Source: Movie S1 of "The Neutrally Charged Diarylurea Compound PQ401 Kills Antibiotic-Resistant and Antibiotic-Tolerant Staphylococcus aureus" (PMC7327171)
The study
The authors examine PQ401, a small diarylurea compound previously characterized as an inhibitor of the insulin-like growth factor I receptor, and test whether and how it acts on the bacterium Staphylococcus aureus and on lipid membranes.

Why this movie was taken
It tests the compound on an artificial membrane, with no living cells. The object filmed is a giant unilamellar vesicle (GUV), a sphere bounded by a single lipid bilayer, made of DOPC/DOPG (7:3) to mimic the negatively charged S. aureus membrane. The bilayer carries 0.05% of a rhodamine-labelled lipid (18:1 Liss Rhod PE), so brightness (shown in grey) reports where labelled lipid is. PQ401 at 4 µg/ml was added at t = 0 s. Companion movies show a solvent (0.1% DMSO) control and vesicles of a mammalian-like lipid mixture. Single panel, fluorescence microscope, 63× objective. The printed clock runs from 0 to about 103 s over 443 frames (some repeated). Scale bar 20 µm.

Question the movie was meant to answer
Does the vesicle's shape or membrane fluorescence change after the compound is added, and if so, how and when?

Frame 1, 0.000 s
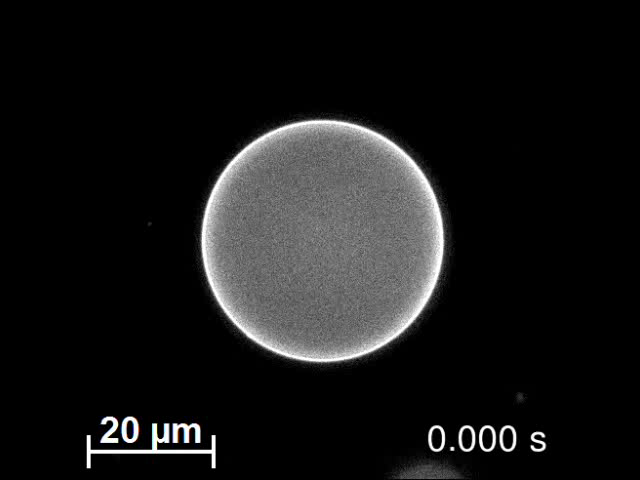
The vesicle is a stripped-down stand-in for the *S. aureus* membrane: one fluid sheet of DOPC and anionic DOPG, two lipid molecules thick, closed around a water-filled lumen, with no proteins, cell wall or metabolism. Both lipids have unsaturated oleoyl chains, so at room temperature the bilayer should be liquid-disordered, with lipids diffusing freely within each leaflet but rarely flipping between leaflets. Hydrophobic cohesion keeps the sheet sealed, and the balance of membrane area against enclosed volume sets its shape. PQ401, a hydrophobic diarylurea, has no receptor here, so any response specific to it must come from partitioning into, or otherwise acting on, the lipids. Inserted molecules could add area, alter curvature or tension, open pores, or drive lipids to demix or bud.

At the moment of addition the bilayer looks intact and at rest. The vesicle is a smooth sphere about 38 µm across, which suggests a membrane without much slack area. Rhodamine-lipid is continuous around the rim, with no gaps, patches, buds or tubes, so there is no visible phase separation. The even signal across the interior is probably out-of-focus membrane above and below the focal plane rather than dye in the lumen. This is the baseline for judging the compound's effect.

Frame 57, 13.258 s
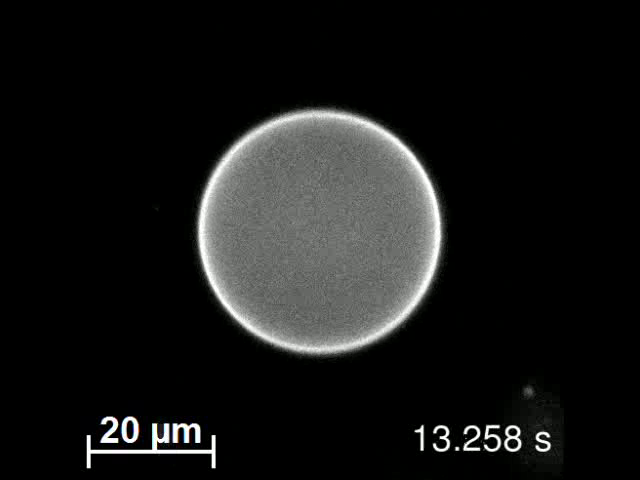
For the first 13 s the bilayer shows no clear response to PQ401. The vesicle remains a closed sphere about 38–39 µm across, with rhodamine-lipid continuous around the rim and no buds, tubes, patches or gaps. Its small shifts look like drift, and the slightly softer, broader rim is probably a change of focus rather than membrane thickening.

This argues against immediate rupture or gross lipid demixing, but not against binding. PQ401 may still be arriving by diffusion and mixing, or already dissolving into the outer leaflet below the level that deforms it. At fixed enclosed volume, a little added area need not enlarge the sphere. It would first relax tension and feed undulations that may be too small to resolve, and bending outward into a bud would need more slack area or a larger mismatch between leaflets. Small pores would also be invisible here, because the lumen carries no tracer.

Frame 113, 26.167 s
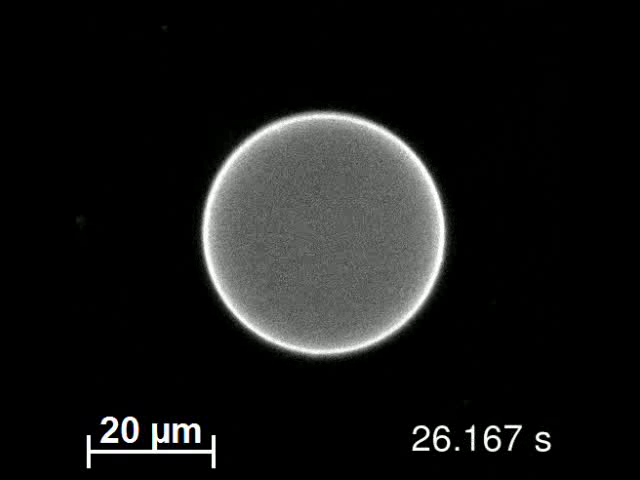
The bilayer is still a closed sphere about 38–39 µm across at 26 s after PQ401 was added, but the labelled lipid gives a first hint of change. Signal across the vesicle's face held roughly steady for some 23 s, apart from an abrupt step up near 16 s, then began to fall, and is now more than 10% below its starting level. Bleaching should begin with illumination, so a late onset argues against bleaching alone; a change of focus or exposure could still contribute. If it is real, lipid is leaving the smooth sheet or the dye's surroundings are altering. The rim is thin and sharp again, with no clear buds, patches or gaps, which supports reading its earlier softening as focus or slight motion rather than membrane thickening.

The otherwise calm outline allows two explanations. Delivery may be limiting: a small molecule diffuses roughly 100 µm in 10 s but needs many minutes to cover a millimetre, so arrival depends heavily on mixing. Alternatively, PQ401 may already be accumulating in the outer leaflet, below the level at which added area or leaflet mismatch bends the sheet. The rhodamine reports lipid, not the drug, so these frames cannot separate the two.

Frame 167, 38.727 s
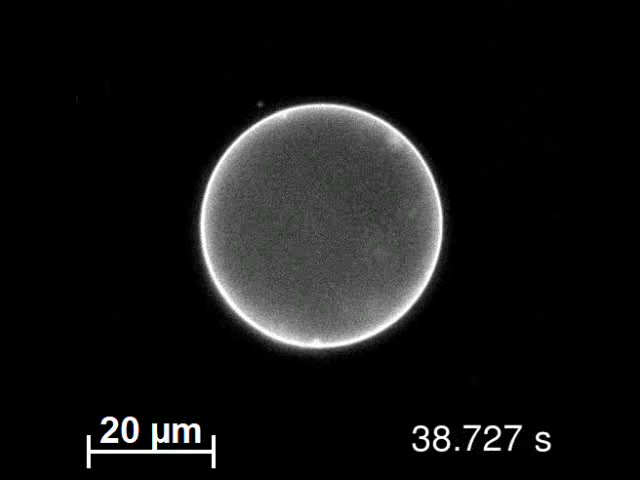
The bilayer now shows its first probable response to PQ401: labelled lipid gathers at small sites, beginning on the outer side of the sphere. From about 27 s the outline bulges slightly at the upper left, and from about 31 s a pointed bump stands out from the bottom rim until about 36 s. By 34 s a speck lies nearly 3 µm beyond the upper-left rim and keeps its place relative to the vesicle, so it is probably tethered to the membrane. Hazy foci spread over the face from about 32–34 s, brighter ones lie at or just inside the rim by 36–39 s, and a faint haze starts to collect outside the lower-left rim from about 35 s.

Local excess bilayer probably explains them: inserted drug would add area or unequal leaflet stress, which the membrane could relieve as buds or tubes, and outward bending would suit extra area in the outer leaflet. Lipid clustering or attached debris remains possible, since the sites are too small to resolve. A micrometre-sized bud needs under 0.1% of this membrane's area, so the nearly unchanged diameter is no objection, and the continuous rim argues against rupture.

The vesicle's face meanwhile loses roughly another quarter of its signal, steepest up to about 29 s. Its onset after a steady start argues against bleaching alone, although focus or exposure could contribute.

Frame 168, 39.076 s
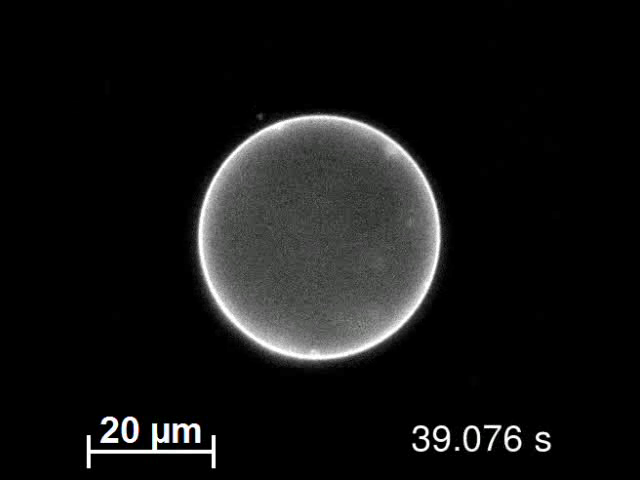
The membrane holds its shape over this third of a second, and the small lipid-rich sites persist without clearly growing. The whole vesicle shifts by about 2 µm, but a speck in the surrounding medium moves almost equally, so this is flow or stage movement rather than a response to PQ401. The diameter stays near 38–39 µm and rhodamine-lipid remains continuous around the rim.

The foci travel with the vesicle and keep roughly their places on it, which rules out fixed camera artefacts and fits structures held on the bilayer. It does not prove attachment, because the outside speck moved too. The focus at the lower rim now looks slightly more distinct on the lumen side. That would suit a small inward bud or fold still joined to the membrane, although a slight change of focus could look the same. Probably the sheet is storing a little excess area at these sites, while the rest remains smooth and closed.

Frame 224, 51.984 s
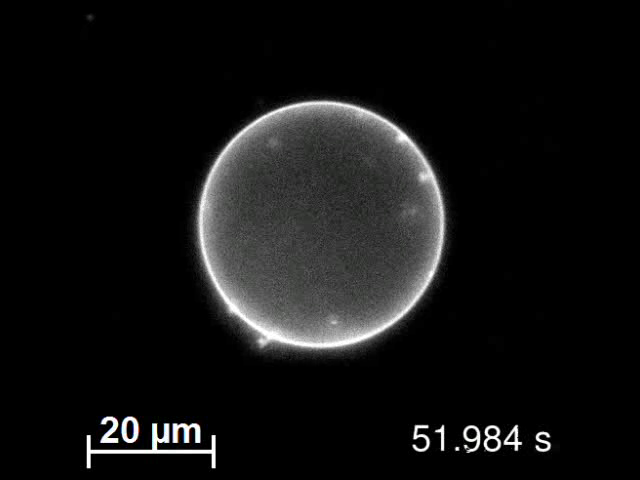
The membrane's response is growing in two ways: lipid gathers at more and brighter sites on both faces of the bilayer outline, and from about 42 s the sphere itself slowly enlarges. Its diameter rises by roughly 1% over these 10 s, to about 1.5–2% above its starting size, while the rim stays continuous and sharp, so simple blurring does not explain it. A taut sphere can enlarge only if membrane area is released or added and water enters, so PQ401 may be adding area and making the bilayer leaky. Flattening of the vesicle against a surface could also widen its outline without any inflow.

A compact focus sits just inside the upper rim by 41 s, and others on the right sharpen from 43 to 50 s. Outside the lower-left rim a diffuse lipid haze builds to a plateau by about 45 s, and by 45–47 s small bodies project 1–2 µm from the same stretch of membrane. Probably excess bilayer is collecting there as buds, tubes or aggregates, much of it out of focus. Outward bodies would suit extra outer-leaflet area, but arriving lipid debris could also explain them.

The foci are mobile. Two on the right travel several micrometres toward the upper rim, while the bottom one moves about 4 µm inward in projection. Sliding over the curved surface or rotation could produce this, so the inward bud suggested earlier remains unproven.

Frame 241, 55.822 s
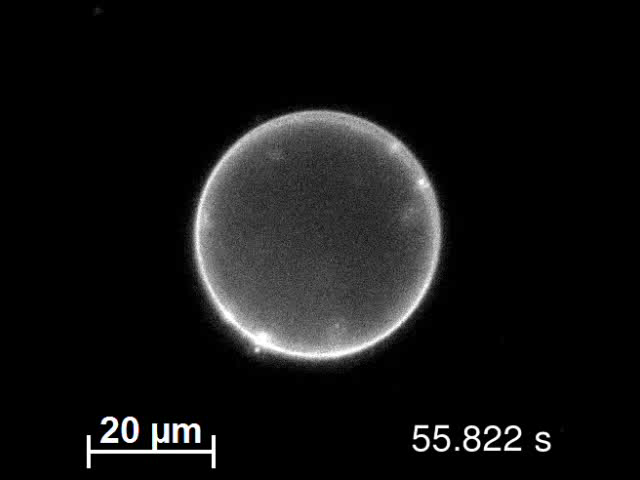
The membrane is at its most stretched so far and carries a clear outward structure. The sphere's outline has crept to about 2% wider than at the start, roughly 6% more volume if it is still spherical, and levels off from about 54 s. At the lower-left rim the projecting body resolves by about 52.7–54 s into a short stalk, roughly 2–3 µm long, with a bright tip. From 54.4 s the stalk fades while the tip stays within about 2 µm of the rim, and by 55–56 s labelled lipid brightens at its base. This favours a bilayer bud or tubule over loose debris. Rising membrane tension could be drawing lipid from the tubule back into the sheet, or the neck may have thinned, pinched off or tilted out of focus.

The diffuse lipid outside this stretch of rim persists, slightly weaker than at its peak. Other sites hold their places, and hazy halos around two put them out of focus, probably on membrane above or below the focal plane.

In the latest frame the upper-right rim smears inward while the opposite edge barely moves. That would suit an outline that is contracting or shifting within one exposure, but a single frame cannot say which.

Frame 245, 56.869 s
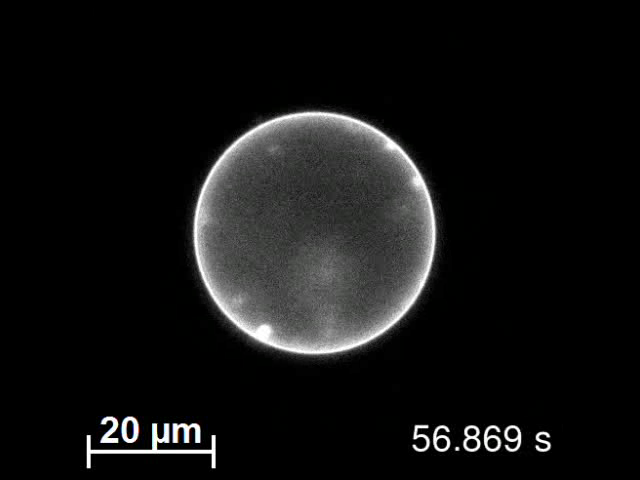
The vesicle suddenly contracts: between 55.8 and 56.5 s the bilayer outline loses about 2% of its diameter, back to its starting size, and stays closed with a sharp rim. All the slow enlargement of the previous 15 s is gone in about half a second. If the vesicle is spherical, some 5–7% of its volume has left. The likeliest cause is a brief pore that vented the stretched lumen and resealed, though no opening is resolved, and release of a flattened vesicle could also narrow the outline. In other work, bilayers tolerate only about 5% area expansion, and osmotically swollen vesicles burst and reseal in this stepwise way (PMC4197780). A simple focus change fits poorly, because blurring moves the outer and inner edges of the rim in opposite directions, whereas here they shrink together.

The lower-left membrane reorganises at the same moment. The diffuse lipid outside that rim largely vanishes, the bright tip merges with its base into a body about 2 µm across on the lumen side, and a neighbouring outer site ends several micrometres inside the outline. A broad lipid haze appears over the vesicle's lower face. Outer lipid may have been drawn over or through the membrane near a pore, and a smaller sphere leaves over 3% of the bilayer, well over 100 µm², to be folded away. In electroporated charged vesicles, partial bursting likewise leaves excess lipid as tubules where the pore closed (PMC8188222).

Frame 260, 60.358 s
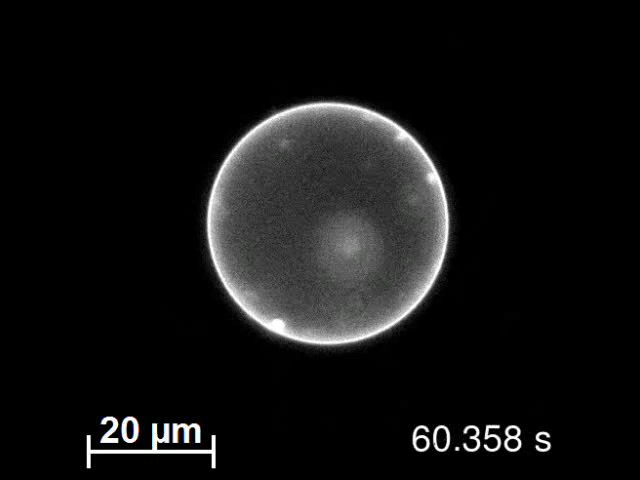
A lipid-rich structure away from the focal plane becomes the main visible change, while the bilayer itself stays closed at about 38 µm. The diffuse haze over the lower face gathers by about 58 s into a rounder patch with a brighter centre, then stays roughly 10 µm across. That spread fits a compact, out-of-focus source better than a broad phase-separated domain.

The patch shifts about 3 µm toward the vesicle's centre, while the lower-left body and upper foci nearly keep their places on the sphere. Rigid rotation therefore cannot explain its motion; probably a bud, tubule or lipid aggregate slides across the fluid membrane or swings on a tether. A faint tail toward the lower rim, clearest near 57 s and almost gone by 60 s, could be such a tether or a second site. Attachment is unproven: the body could lie in the lumen or outside.

The lower-left body persists without re-extending outward, and the continuous rim argues against rupture.

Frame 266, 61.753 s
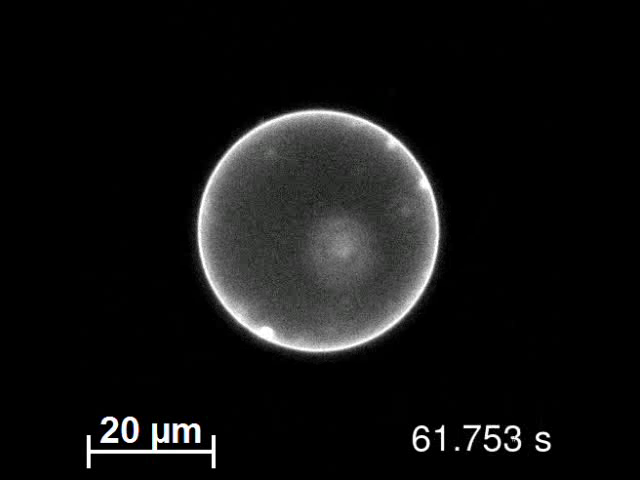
The bilayer is in a brief steady phase, holding its lipid-rich structures without visibly making more. It stays a closed sphere about 38 µm across with a continuous rim. The vesicle drifts about 2 µm, and the lower-left body and the two foci on the upper-right rim keep their places on it. They are therefore probably bound to the membrane, although shared flow could carry unattached lipid along too.

The large out-of-focus patch follows only part of this drift, slipping about 1 µm relative to the rim. Thermal motion of a small bud or aggregate on a fluid bilayer could explain so small a step, with no need for an active pull. Its similar size and brightness suggest little change in depth or lipid content. The faint tail is no longer evident, so the tether suggested earlier gains no support.

Any PQ401-driven remodelling over these 1.4 s is too slow or too fine to resolve.

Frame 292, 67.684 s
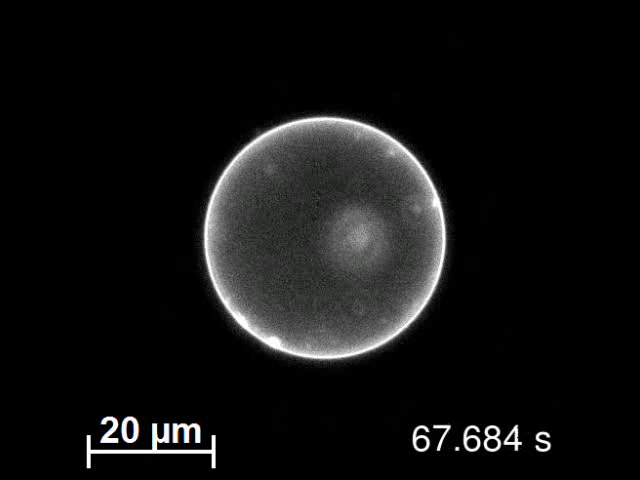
The bilayer keeps rearranging its lipid without losing closure: over these 6 s a second compact site settles on the lower-left rim. It lies at the same angle as the faint neighbour that jumped inside the outline at 56 s, and has moved back outward by roughly 3 µm, so it is probably that structure sliding toward the vesicle's equator rather than a new bud. It reaches the rim by about 62–63 s and persists as a streak hugging the lumen side.

The sites also move independently. The lower-left body nearly holds its place, the right-rim focus slides about 2 µm down along the rim, and the large out-of-focus patch travels about 3 µm the other way. No rigid rotation explains this, so lateral mobility on a fluid bilayer is likely. The patch's fairly steady course suggests surface flow as well as thermal motion, though neither is proven.

The diameter has held near 38 µm since the abrupt contraction, with no sign of renewed swelling. Probably the vesicle is no longer under rising tension, and the membrane freed by shrinking stays stored in these lipid-rich sites.

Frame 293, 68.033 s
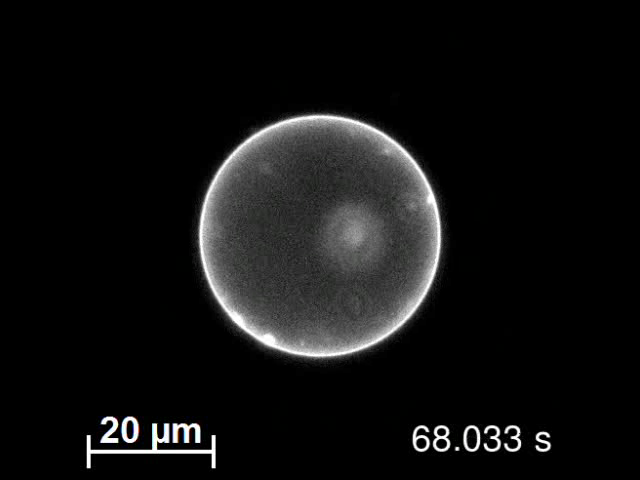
The bilayer does not visibly remodel over this third of a second. It stays a closed sphere about 38 µm across with a continuous rim, and the two lower-left bodies and the right-rim foci persist without clear growth, loss or outward extension.

The whole vesicle drifts by just under 1 µm, and the membrane sites move with it to within a few tenths of a micrometre. This time the large out-of-focus patch also follows almost fully. That fits a bud or lipid aggregate held on the membrane, although shared flow or stage movement would carry an unattached body along too. Its earlier slide averaged only about 0.5 µm/s, so little slippage is expected in so short a time, and this frame neither supports nor weakens the surface-flow idea.

Any PQ401-driven change in membrane area or leaflet stress is therefore probably building over seconds, and the lipid-rich structures last far longer than one frame interval.

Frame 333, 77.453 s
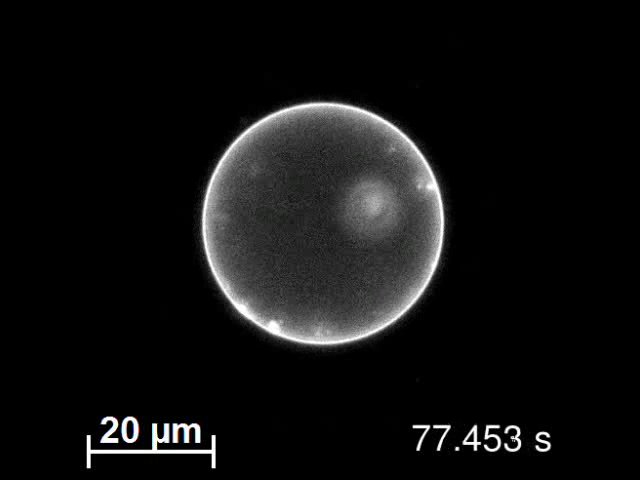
The bilayer remains closed while its lipid-rich sites keep rearranging over the surface. The large out-of-focus patch moves steadily about 4 µm toward the upper-right rim, at roughly 0.4 µm/s, and tightens slightly from about 10 to 9 µm. A hazy site near the right rim also moves outward in projection, by 1–2 µm, and sharpens. A body sliding down a curved membrane toward the equator would approach the focal plane in just this way, so attachment to the bilayer gains support.

The right-rim focus and both lower-left bodies nearly hold their places and stay sharp, again arguing against rigid rotation. The patch's persistent direction suits surface flow, though diffusion alone could cover this distance. A faint site near the bottom rim also becomes clearer from about 71 s; it may be new or sliding into focus.

With the diameter still near 38 µm and the rim continuous, PQ401 is probably producing gradual, local membrane folding or lipid clustering rather than collapse.

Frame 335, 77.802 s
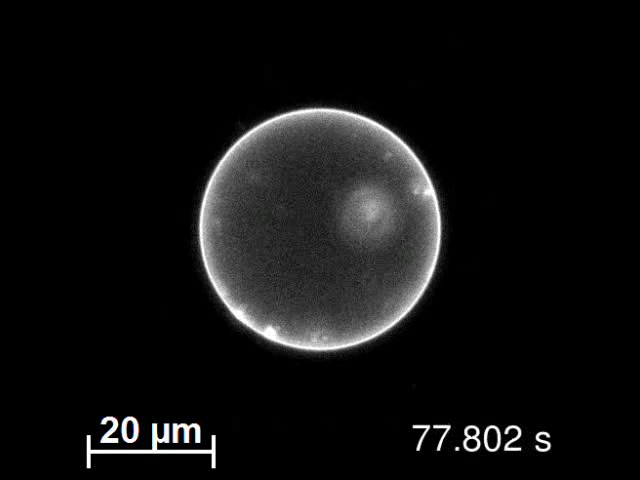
The bilayer does not visibly remodel over this third of a second. It remains a closed sphere about 38 µm across with a continuous rim, and its lipid-rich sites neither multiply nor extend outward. The vesicle drifts about 1 µm, and a speck in the medium below it moves by a similar amount in roughly the same direction, so flow or stage movement explains the shift better than any response to PQ401.

The right-rim focus, both lower-left bodies and the large out-of-focus patch all keep their places on the sphere to within a few tenths of a micrometre. That is consistent with attachment but cannot prove it, since the surroundings moved too. The faint site at the bottom rim is still present and perhaps slightly more granular, which could be several tiny folds or aggregates or just a small focus change. Any PQ401-driven remodelling therefore probably continues over seconds, with the membrane still sealed at this resolution.

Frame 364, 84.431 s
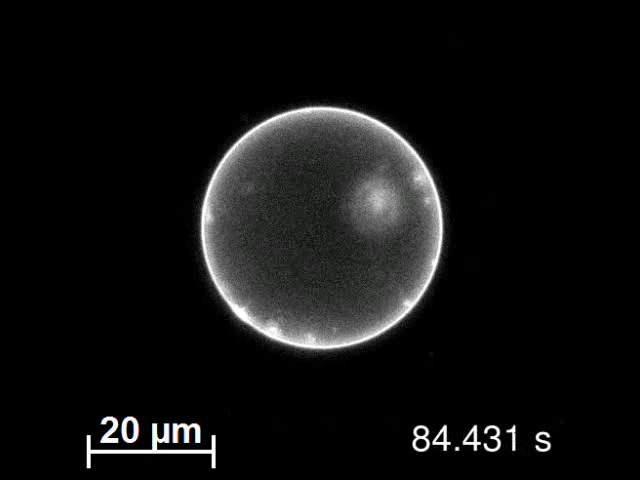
The bilayer now carries more lipid-rich sites around its outline, yet it stays closed and spherical at about 38 µm. Two small foci become distinct from about 79 s, one near the left rim and one at the lower right. By 84 s both have moved about 1–2 µm outward in projection to reach the rim. They probably slid over the fluid membrane toward its equator, although a change of focus could contribute, and they may have existed earlier out of view.

The elongated right-rim site resolves into two foci about 3–4 µm apart. This could be two neighbouring structures drifting apart rather than one dividing. The granular bottom site sharpens into a compact focus, while the large patch continues toward the rim at only about 0.2 µm/s, which weakens the idea of steady surface flow.

PQ401 is probably still driving local folding or lipid clustering, with no visible rupture. The dimmer lower-left body appears only in the latest frame, so lipid loss there is unproven.

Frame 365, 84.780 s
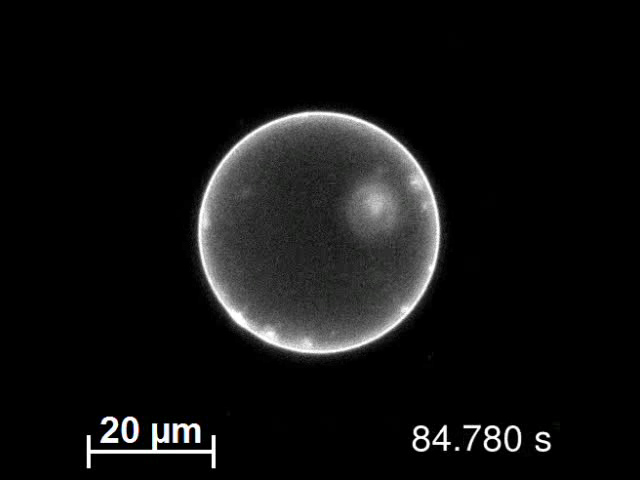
The bilayer does not visibly remodel over this third of a second: it stays a closed sphere about 38 µm across, with rhodamine-lipid continuous around the rim. The whole vesicle drifts about 1 µm. The two right-rim foci, the lower-right focus, the lower-left and bottom bodies and the large out-of-focus patch all move with it, keeping their places to within a few tenths of a micrometre. This supports the view that they are held on the membrane, although shared flow could still carry unattached lipid along.

The left-rim focus and the lower of the right-rim foci look slightly softer, a change too small and brief to count as lipid dispersing. Both right-rim foci remain separate, so their resolution into two was not a one-frame fluctuation. PQ401-driven folding or lipid clustering, if it continues, is probably still changing the membrane over seconds, and the lipid-rich sites already formed show no sign of being quickly reabsorbed.

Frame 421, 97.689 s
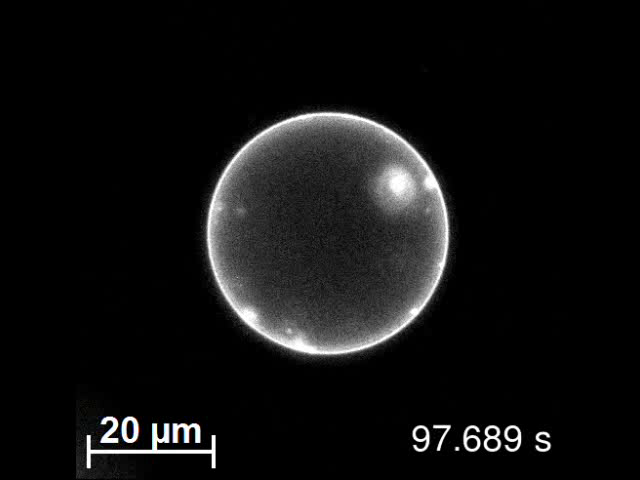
The bilayer is redistributing its lipid-rich structures over an intact sphere, still about 38 µm across. The large out-of-focus patch slides another 4 µm or so toward the upper-right rim, while its halo tightens from roughly 8 to 7 µm and its core brightens. A body on this sphere would come about 3 µm closer to the focal plane over that path, enough to explain the tightening, so membrane attachment gains support. Its brightening therefore need not mean added lipid.

Other sites move in different directions. The original lower-left body, which began to dim at 84 s, is now only a small focus that has drifted about 1–2 µm in from the rim; its lipid may have spread back into the sheet or passed to its neighbours, or part of it may have left focus. The bottom body slides along the rim toward it, closing the gap from about 6 to 2 µm by 98 s without clearly fusing. The second lower-left site, farther round the rim, brightens strongly instead. A faint left-hand focus sharpens, and the main right-rim focus brightens as it reaches the outline. Independent diffusion or local membrane flow could produce this.

PQ401 has probably left folds or aggregates that persist as a population while single ones grow and fade, with no visible rupture.

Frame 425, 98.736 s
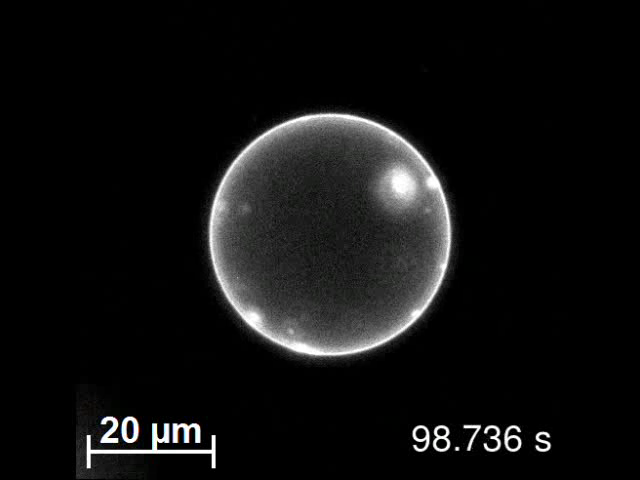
The bilayer makes no clear new structure over this second. It remains a closed sphere about 38 µm across with a continuous rim, and the vesicle as a whole drifts by just under half a micrometre. The right-rim and lower-right foci largely keep their places on it, while the large out-of-focus patch slips only a few tenths of a micrometre further toward the upper-right rim, as its earlier slow slide would predict.

The clearest local change is at the bottom. The brighter body there flattens against the outline, and the small focus beside it stays separate, with the gap opening from about 2 to 3 µm. Their approach has therefore not led to fusion. A bud or aggregate sliding toward the vesicle's equator could look like this, as could slight tilting or a focus change, so the flattening does not show reabsorption into the membrane. Whatever stress PQ401 imposes, the membrane probably still holds it in long-lived, mobile lipid-rich sites.

